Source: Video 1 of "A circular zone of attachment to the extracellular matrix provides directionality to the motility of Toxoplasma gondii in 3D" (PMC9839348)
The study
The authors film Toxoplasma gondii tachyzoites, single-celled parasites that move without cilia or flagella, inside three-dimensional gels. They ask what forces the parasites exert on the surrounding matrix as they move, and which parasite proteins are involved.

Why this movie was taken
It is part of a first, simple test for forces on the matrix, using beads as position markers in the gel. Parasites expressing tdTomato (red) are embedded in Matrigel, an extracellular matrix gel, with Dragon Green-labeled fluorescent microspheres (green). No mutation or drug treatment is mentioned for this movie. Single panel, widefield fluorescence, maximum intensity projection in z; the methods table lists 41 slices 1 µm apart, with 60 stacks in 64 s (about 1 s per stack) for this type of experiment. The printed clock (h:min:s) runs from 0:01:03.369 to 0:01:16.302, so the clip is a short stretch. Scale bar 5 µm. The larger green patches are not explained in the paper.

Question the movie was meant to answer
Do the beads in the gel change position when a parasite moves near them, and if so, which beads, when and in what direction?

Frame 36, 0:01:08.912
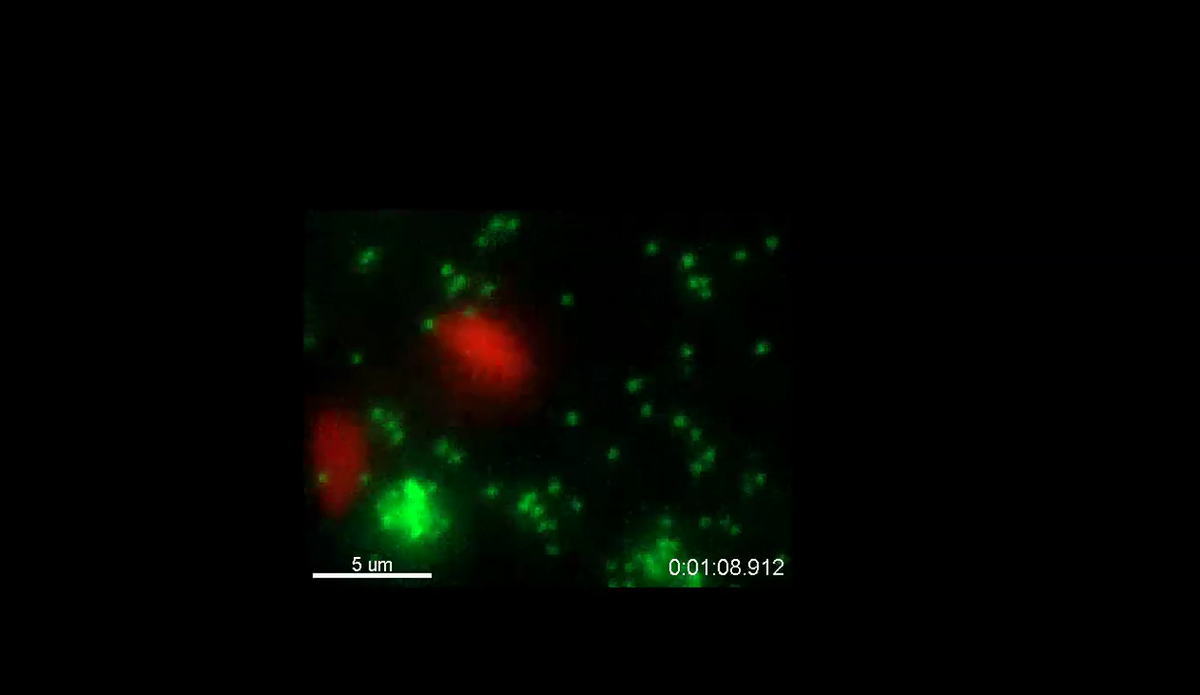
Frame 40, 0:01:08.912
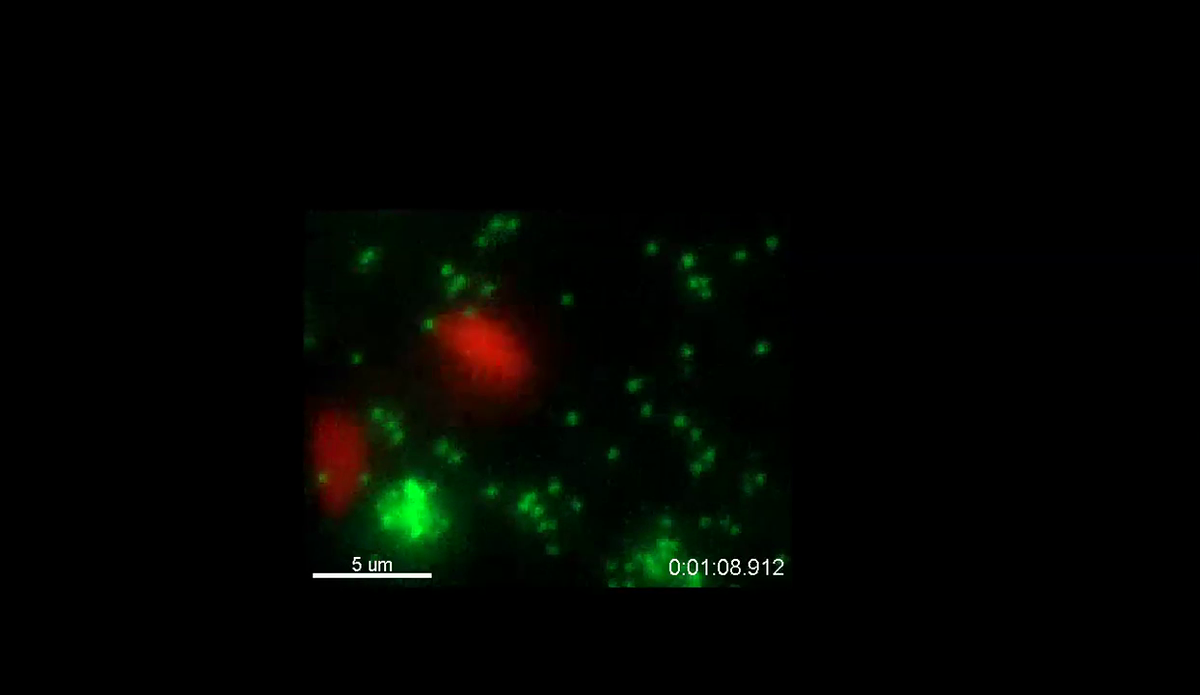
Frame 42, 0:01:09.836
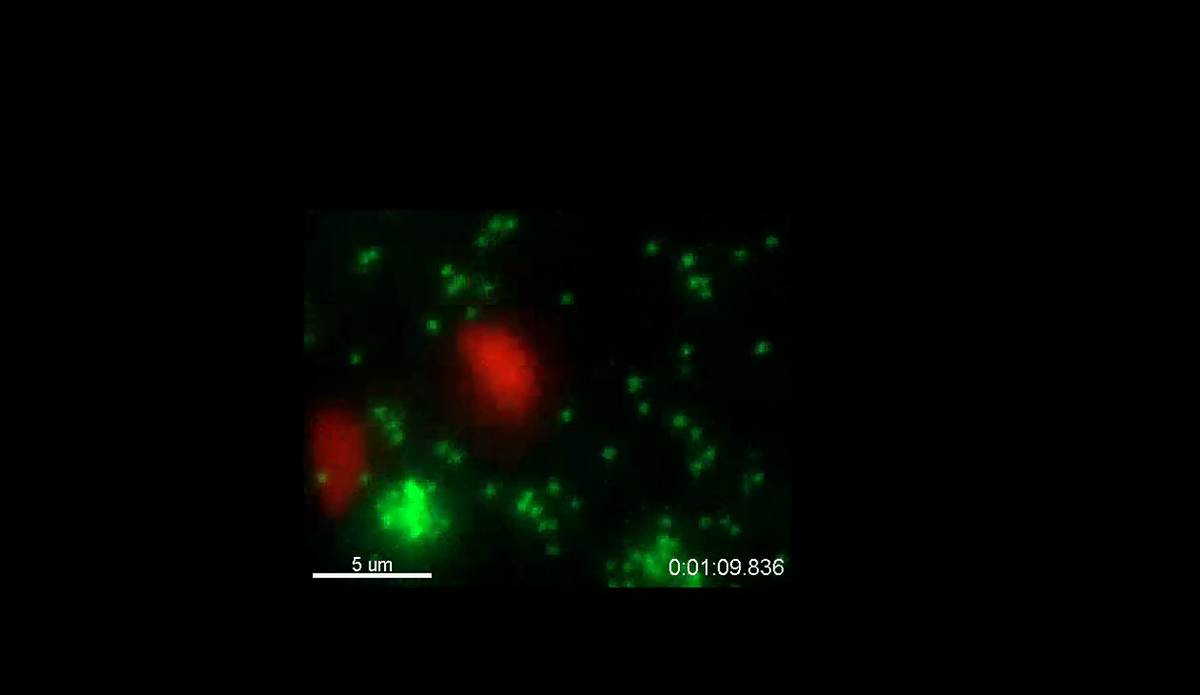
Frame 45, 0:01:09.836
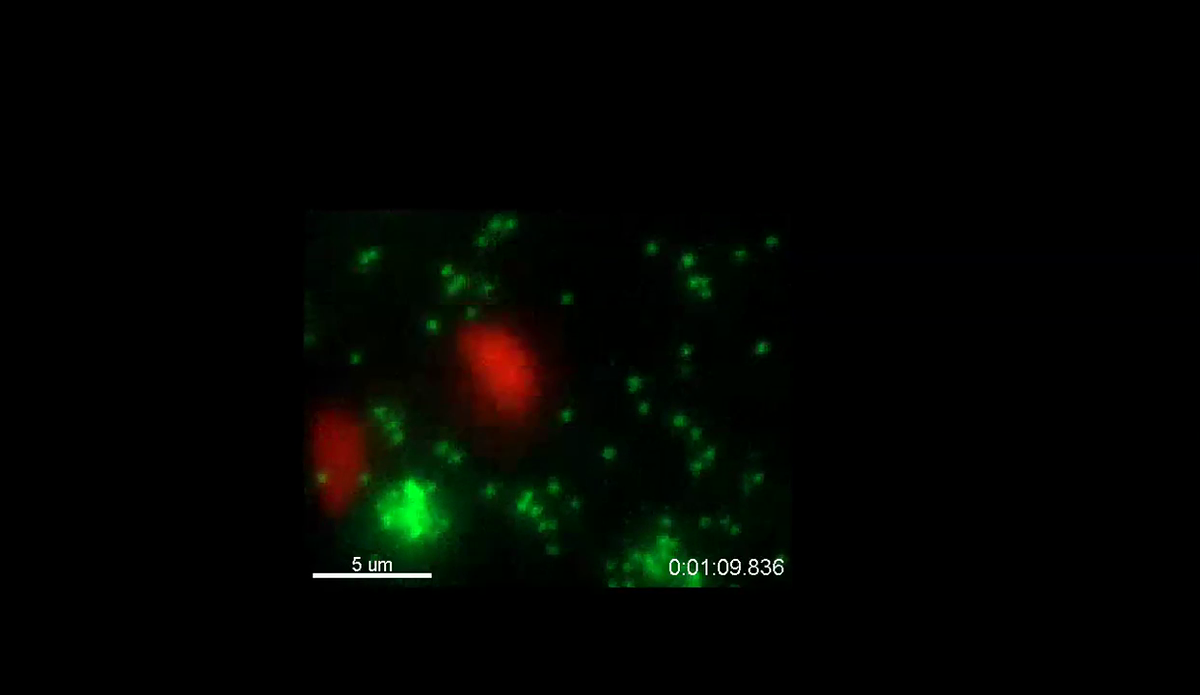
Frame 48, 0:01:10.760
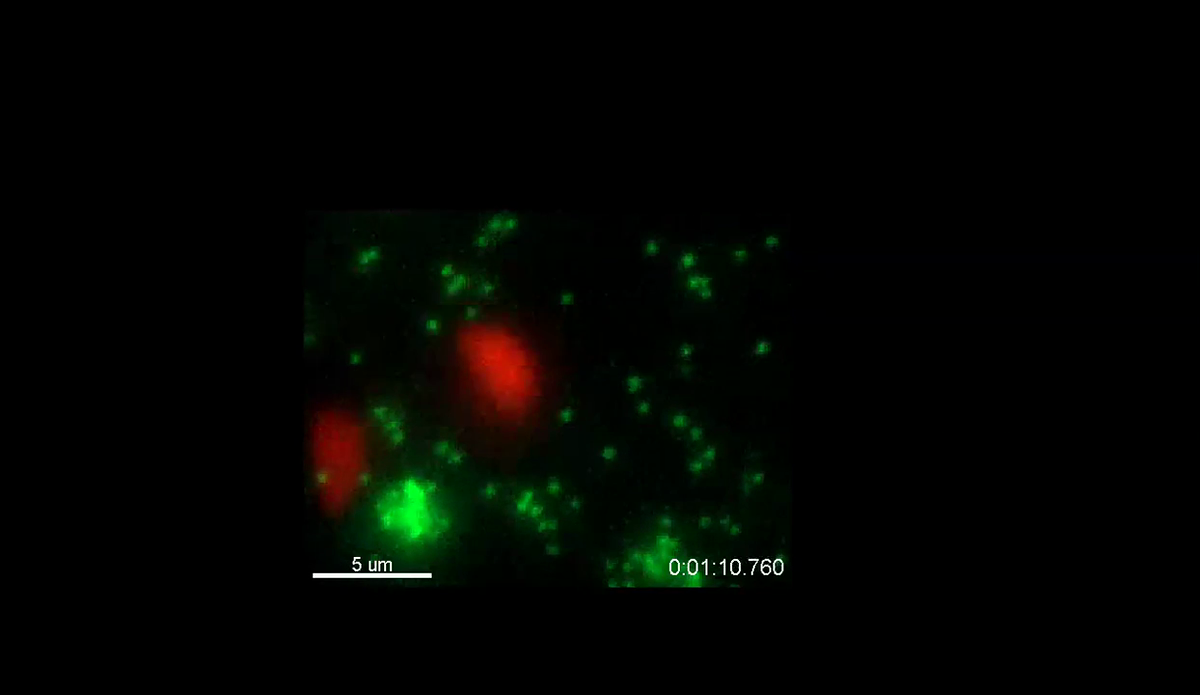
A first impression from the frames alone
Sawtooth loading and release: gel is drawn in slowly while the parasite stalls, then springs forward in one step as it surges. Seen: after drift correction, the flank bead is drawn about 0.7 µm and its outer neighbour about 0.5 µm toward and then along the cell, over about 6.5 s. Most of this spans the turn, the creep (about 0.2 µm advance) and the pivot (under 0.1 µm). Between 0:01:15.379 and 0:01:16.302 both move forward by about 0.55 and 0.4 µm while the cell advances about 1.1 µm. Established: loaded adhesions in motile cells can rupture and release stored strain. Inference: the grip may hold the parasite back until it breaks, so the slow phase could be a loaded state rather than a weak motor. Inward pull alone is the expected type of answer to the authors' question; the coupling of release to speed is less obvious. It rests on one cycle, and the advancing body could have pushed the beads.

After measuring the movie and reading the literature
Gel pulled in, then springs back in one step
In one filmed Toxoplasma parasite, beads in the gel ahead were drawn in by up to 0.7 µm and the two nearest then recoiled about three quarters of the way in a single time step, but most of the nearest bead's pull built up while the parasite was moving fast, and the paper already reports this pull, hold and one-step release.

A Toxoplasma tachyzoite gliding through Matrigel drags nearby gel toward itself. The question was whether the gel is loaded slowly during a stall and then springs forward as the parasite surges. The decisive tests, order of recoil and acceleration in many cells at faster volume rates, cannot be run here: there is one recoil in one cell.

The recoil is real. After correction with far beads, the bead beside the leading flank is displaced 0.73 µm and its outer neighbour 0.56 µm. In the last step they move back to 0.17 and 0.15 µm, while far beads move about 0.03 µm. Six of nine loaded beads near the cell move back above noise, but only three of nine recover more than half. The main two retrace their own path, and the outer one is 2.5 to 3 µm from the cell edge. Elastic return explains this better than shoving, though a small push on the nearest bead remains possible.

The slow-loading half does not hold. The file has 15 time points, and three repeat the one before, two of them inside the 'stall'. Of the flank bead's 0.73 µm, 0.45 µm is gained in two steps when the cell moves 1.1-1.6 µm. The cell is already speeding up, at 0.29 then 0.55 µm per step, while that bead is still being drawn in. Of six fast steps, one carries the recoil. The cell also rounds up and brightens, so tilt in z may alter its apparent advance. A braking grip whose rupture frees the cell is an untested inference from one coincidence.

Other movies give no support for the coupling (0 of 4). In Video 2 the bead is drawn in while the cell is slow, but the following surge brings almost no recoil. Video 7 shows pull then release without a clear surge. In Video 8 the parasite pulls repeatedly, hardly moves and the gel does not relax, which suits a loaded state but shows no release.

The paper already reports the essential pattern. It says beads return to their original positions, shows this very bead in Figure 1B, and plots one-frame release in all 25 constrictions. It also shows faster movement after the constriction passes mid-body. Speed peaks after a drop in traction are published for Plasmodium sporozoites (PMC12884444). One detail departs from the paper's wording: here the front bead returns before the parasite has passed it, while a rear-side bead stays displaced. That is one event and needs faster imaging of many cells.

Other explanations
1. Advancing body pushes the beads. About 10% as sole cause. For: the gap from cell edge to flank bead shrinks from 0.86 to 0.48 µm, and both main beads move mostly outward from the cell. Against: the outer bead is about 2.5 to 3 µm from the edge yet moves 0.41 µm; both retrace their path and stop short of the start. A small share of push on the flank bead cannot be excluded.
2. The cell tilts or moves in z. About 15% as contributor. For: its outline rounds from 3.6 by 2.3 to 3.0 by 2.6 µm and its maximum brightness rises. It could alter the apparent 1.1 µm advance; it would not send separate beads back toward their origins.
3. Drift or compression. Under 3% for the recoil. Repeated pictures do exaggerate the stall.
4. Coarse sampling: 'one step' is only an upper bound on release time. Certain.
5. Passage of the constriction: the paper shows parasites go faster once it passes mid-body, which could raise speed and end the pull without any brake. About 40% for the timing link; untestable here.

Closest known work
Nearest: PMC9839348 (source, passages opened): same pull, hold and one-frame release, same bead; speed is linked to constriction position, not to release.
PMC12884444 (passages opened): Plasmodium sporozoites on soft gels; a drop in peak traction was followed by speed peaks, read as 'some kind of sporozoite-substrate rupture event', and strong adhesion is said to impede motion. Same idea; differs in species, flat substrate and force mainly at the rear.
PMC3906025 (passages opened): Toxoplasma in Matrigel moves in bursts with pauses tied to curvature; those passages report no force.
Münter 2009 and Pavlou 2020 are known only through the source's discussion; neither was opened and searches 31 and 34 did not return them.
Left as new: only that, in one event, the gel ahead recoils before the cell reaches it while rear-side gel stays drawn in. The link to speed remains unshown.

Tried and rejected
Drift and compression as cause of the recoil: rejected. Body pushing as sole cause: unlikely on distance and return path. Load built up only during a stall: rejected for the flank bead; load rate against cell speed gives r = 0.45, 0.04 and 0.55 for three beads over 10 steps, so no sign of loading at low speed. Video 2: the bead is drawn 0.47 µm while the cell moves slowly, which agrees with slow loading, but in the 1.60 and 2.17 µm surges its displacement changes only from 0.42 to about 0.37 µm, with no snap. Video 7: the strong map (frame 50) is followed by a map with release arrows (frame 80, as in Fig 4C), but the parasite moves 38, 16 and 22 px around them; whichever way maps and images are paired, release does not bring a clear surge.

